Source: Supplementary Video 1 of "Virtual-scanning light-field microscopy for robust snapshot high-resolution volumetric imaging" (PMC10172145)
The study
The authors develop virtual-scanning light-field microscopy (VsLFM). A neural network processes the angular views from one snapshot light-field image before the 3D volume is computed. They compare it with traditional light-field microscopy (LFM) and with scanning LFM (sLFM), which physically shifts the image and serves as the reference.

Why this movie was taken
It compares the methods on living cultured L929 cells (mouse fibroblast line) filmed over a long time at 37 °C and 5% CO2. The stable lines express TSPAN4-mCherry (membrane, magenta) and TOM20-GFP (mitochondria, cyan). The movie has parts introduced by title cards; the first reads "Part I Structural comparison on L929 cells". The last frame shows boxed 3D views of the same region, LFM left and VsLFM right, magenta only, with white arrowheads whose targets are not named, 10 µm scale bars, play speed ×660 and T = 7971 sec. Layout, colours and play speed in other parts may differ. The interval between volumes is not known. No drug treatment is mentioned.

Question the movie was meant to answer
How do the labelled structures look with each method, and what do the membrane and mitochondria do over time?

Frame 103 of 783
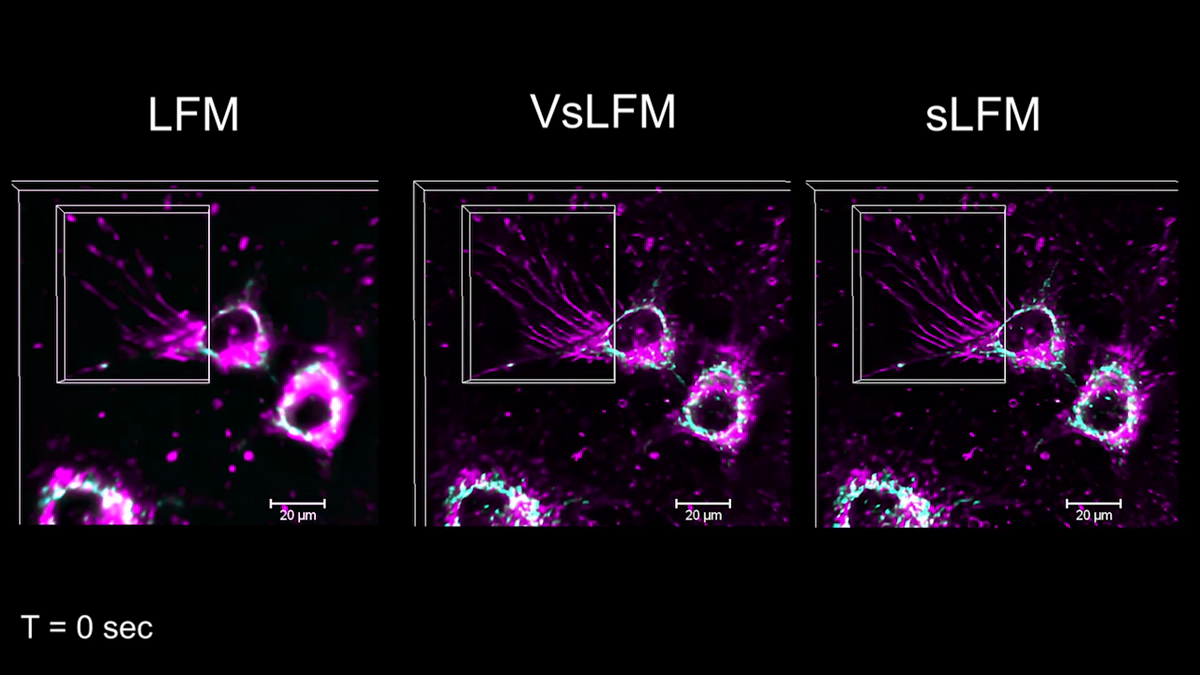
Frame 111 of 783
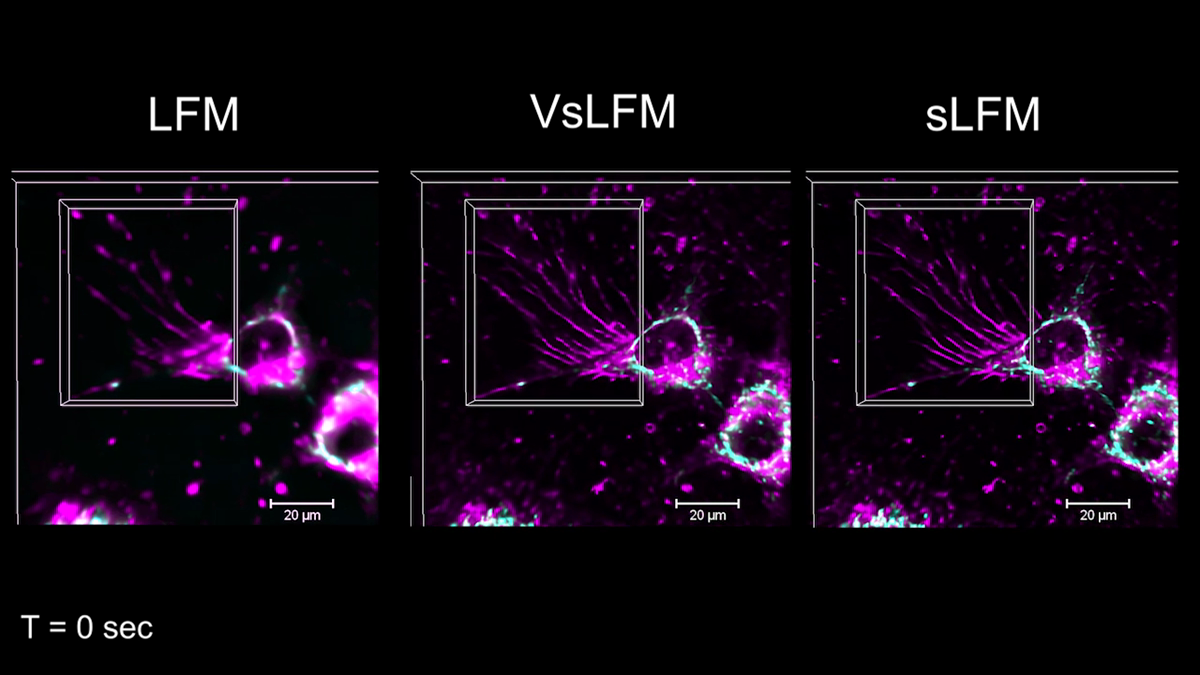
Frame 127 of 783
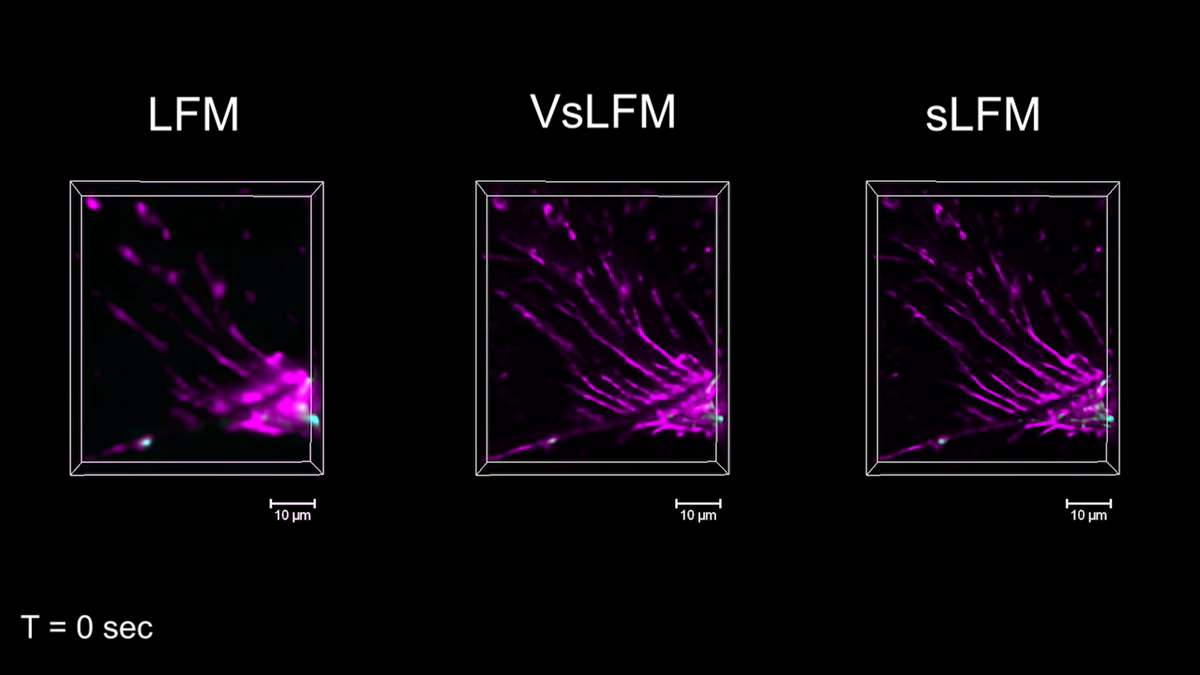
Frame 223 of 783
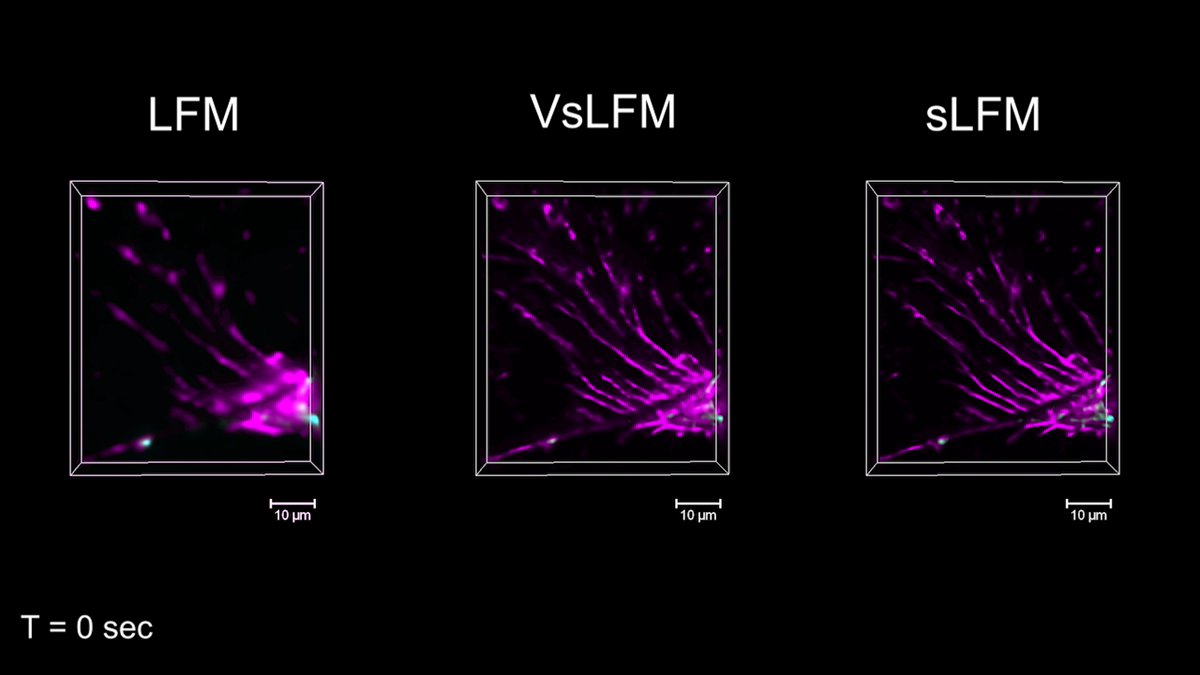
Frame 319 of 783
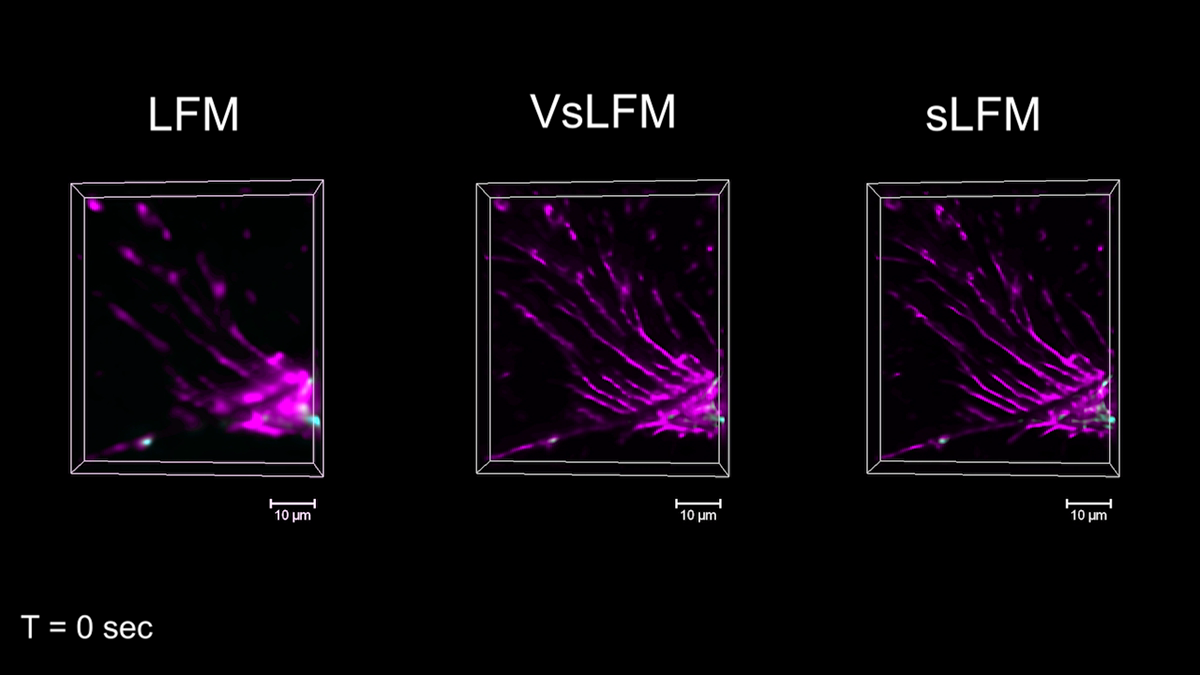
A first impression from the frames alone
A distant TOM20-positive body lies where a persistent TSPAN4 swelling is later marked. Seen: at T = 0 a TOM20-positive body lies on the TSPAN4 process, more than 30 µm from the perinuclear mitochondria and beyond a broken row of TOM20 pieces. It stays on the process when the view turns. Once time runs, a TSPAN4 swelling persists within about 2 µm of that place, and the process beyond it fades. Known: L929 cells can expel damaged mitochondria in migrasomes (mitocytosis). Inference: a mitochondrion may have been stranded in a thinning tail, so geometry as well as damage could decide which mitochondria are left behind. TOM20 is not shown after T = 0, so the identity of the two is unproven.

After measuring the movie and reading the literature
Membrane bulge slides away; marked swelling stays put
In one process of one cell, a mitochondrial label sat on a membrane bulge at the start; the bulge then slid about 9 µm toward the cell, while the swelling the authors later marked grew at a fixed side branch beside the old position, and the mitochondrial label was not shown again.

The decisive test cannot be run: the movie shows TOM20 only at T = 0, and the supplementary figure of this experiment was not available. All below is one process in one cell.

The first reader saw a TOM20-positive body far out on the trailing process of a migrating fibroblast and, later, an arrowed TSPAN4 swelling at nearly the same place. It suggested a mitochondrion stranded in a thinning tail.

The starting picture is sound. The body is compact, lies on the process in all three reconstructions, and is about 32 µm from the mitochondrial ring, though weaker TOM20 pieces reach to within 10-17 µm. The arrowed swelling first sits 1.5 µm from that place, later 2.7 µm, and the process beyond it fades far more than nearby debris.

The link weakens when the intervening minutes are followed. I fitted the corners of the drawn box and mapped the turning frames to one view, choosing depth by static debris. At T = 0 the body coincides with a TSPAN4 bulge; just below is a small side spur. Over about 13 minutes the bulge moves about 9 µm toward the cell, stalls at a branch point and fades. LFM gives a smooth track and VsLFM the same end points. The spur and a farther streak hold their positions to within about 1 µm. The old site dims, brightens again, and leaves a persistent swelling at the spur, where the arrow points.

So two structures are the best reading (about 85%): a bulge that withdrew and a swelling that grew at a fixed branch. That the mitochondrion left with the bulge is inference (about 65%). Three measurements hold it back. A static strand stays at the old site and makes the VsLFM peak jump rather than glide. In LFM the T = 0 membrane peak lies as near the spur as the body. The bulge is not seen to reach the cell body. Stranding keeps about 20%.

Of the two arrowed swellings, one has no TOM20 near it at T = 0, so in this cell proximity to TOM20 was not general. Nothing shows damage, a motor, or a mitochondrion inside the swelling.

The parts are ordinary. Mitocytosis in L929 cells, TSPAN4 recruitment to swellings and transient swellings, and growth at branch points (abstract) are described. The paper mentions mitochondrial behaviours and migrasome formation only in general terms; Figs 2 and 4 show fixed cells. The coincidence is real and the fate of the mitochondrion is undecided. Showing TOM20 for the first 15 minutes would settle it.

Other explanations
1. Mitochondrion stranded and enclosed in the arrowed swelling (first reader). For: 1.5 µm proximity; static membrane remained at the site. Against: the bulge under the body left within about 7 min; the swelling sits on a spur visible beside the body at T = 0. About 20%.
2. The bulge is a membrane junction or TSPAN4 wave that slid past while the mitochondrion stayed elsewhere on the strand or left unseen. For: it stops at a V-junction with a lateral fibre, and a second bright front later moves cellward (x about 680 -> 750 by frame 527). Against: body and bulge coincide at T = 0 in VsLFM. About 15%, if the body is not in the swelling.
3. Display mixing or bleed-through makes the coincidence. For: red at the body falls 169 -> 110 when cyan is removed, more than at the TOM20-free streak (about 130 -> 109). Against: a TSPAN4 peak remains at x = 677 in magenta-only frame 461. Under 5% as the whole explanation.
4. Motion made by view rotation: box-corner alignment, fixed marks and several depths speak against it. Under 3%.
5. Network artefact: the same motion is in plain LFM. Under 2%.

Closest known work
PMC9786993 (opened), nearest: review of mitocytosis; damaged mitochondria leave in migrasomes, including L929 cells with 2 µM CCCP. Same: L929, migrasomes, peripheral mitochondria. Differs: no stressor mentioned here, and no mitochondrion shown inside a swelling.
PMC9950420 (opened): TSPAN4 swellings form in two stages on retraction fibres of NRK cells; some shrink back; mobile TSPAN4 puncta on biomimetic tubes. Same: one growing and one mobile TSPAN4 structure. Differs: no mitochondrial label in the passages read.
PMC10397319 (abstract only): migrasomes form at ends or branch points of retraction fibres; fits growth at the spur.
PMC5793800 (opened): Miro1/TRAK2-dependent retrograde redistribution of mitochondria in mouse embryonic fibroblasts; possible mechanism, untested here.
PMC11994454 (opened) and PMC11103717 (opened): csLFM in vivo and L929 migrasome protocols; no matching event in passages read.
Left as new: only the sequence in one process, a bulge leaving and a swelling growing at the branch beside it, with TOM20 seen once.

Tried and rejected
View turning: removed by fitting box corners; best depth fraction about 0.8 from static debris, where debris correlation reached 0.67 and fan-tip correlation 0.86, so alignment is good but not perfect. Frames near the extreme turns with failed or misfitted corners (479-481, 485-489, 529-533, 537-541) were left out; frame 535 is also less certain. Bleaching as the cause of distal fading: debris fell much less. Repeated frames: near-duplicates about every 10 file frames and a held end; harmless. Automatic swelling peak at frame 587 landed on the drawn arrow; discarded. Peripheral TOM20 as exceptional: thin threads and separate rods occur around other cells at T = 0, so it is not.

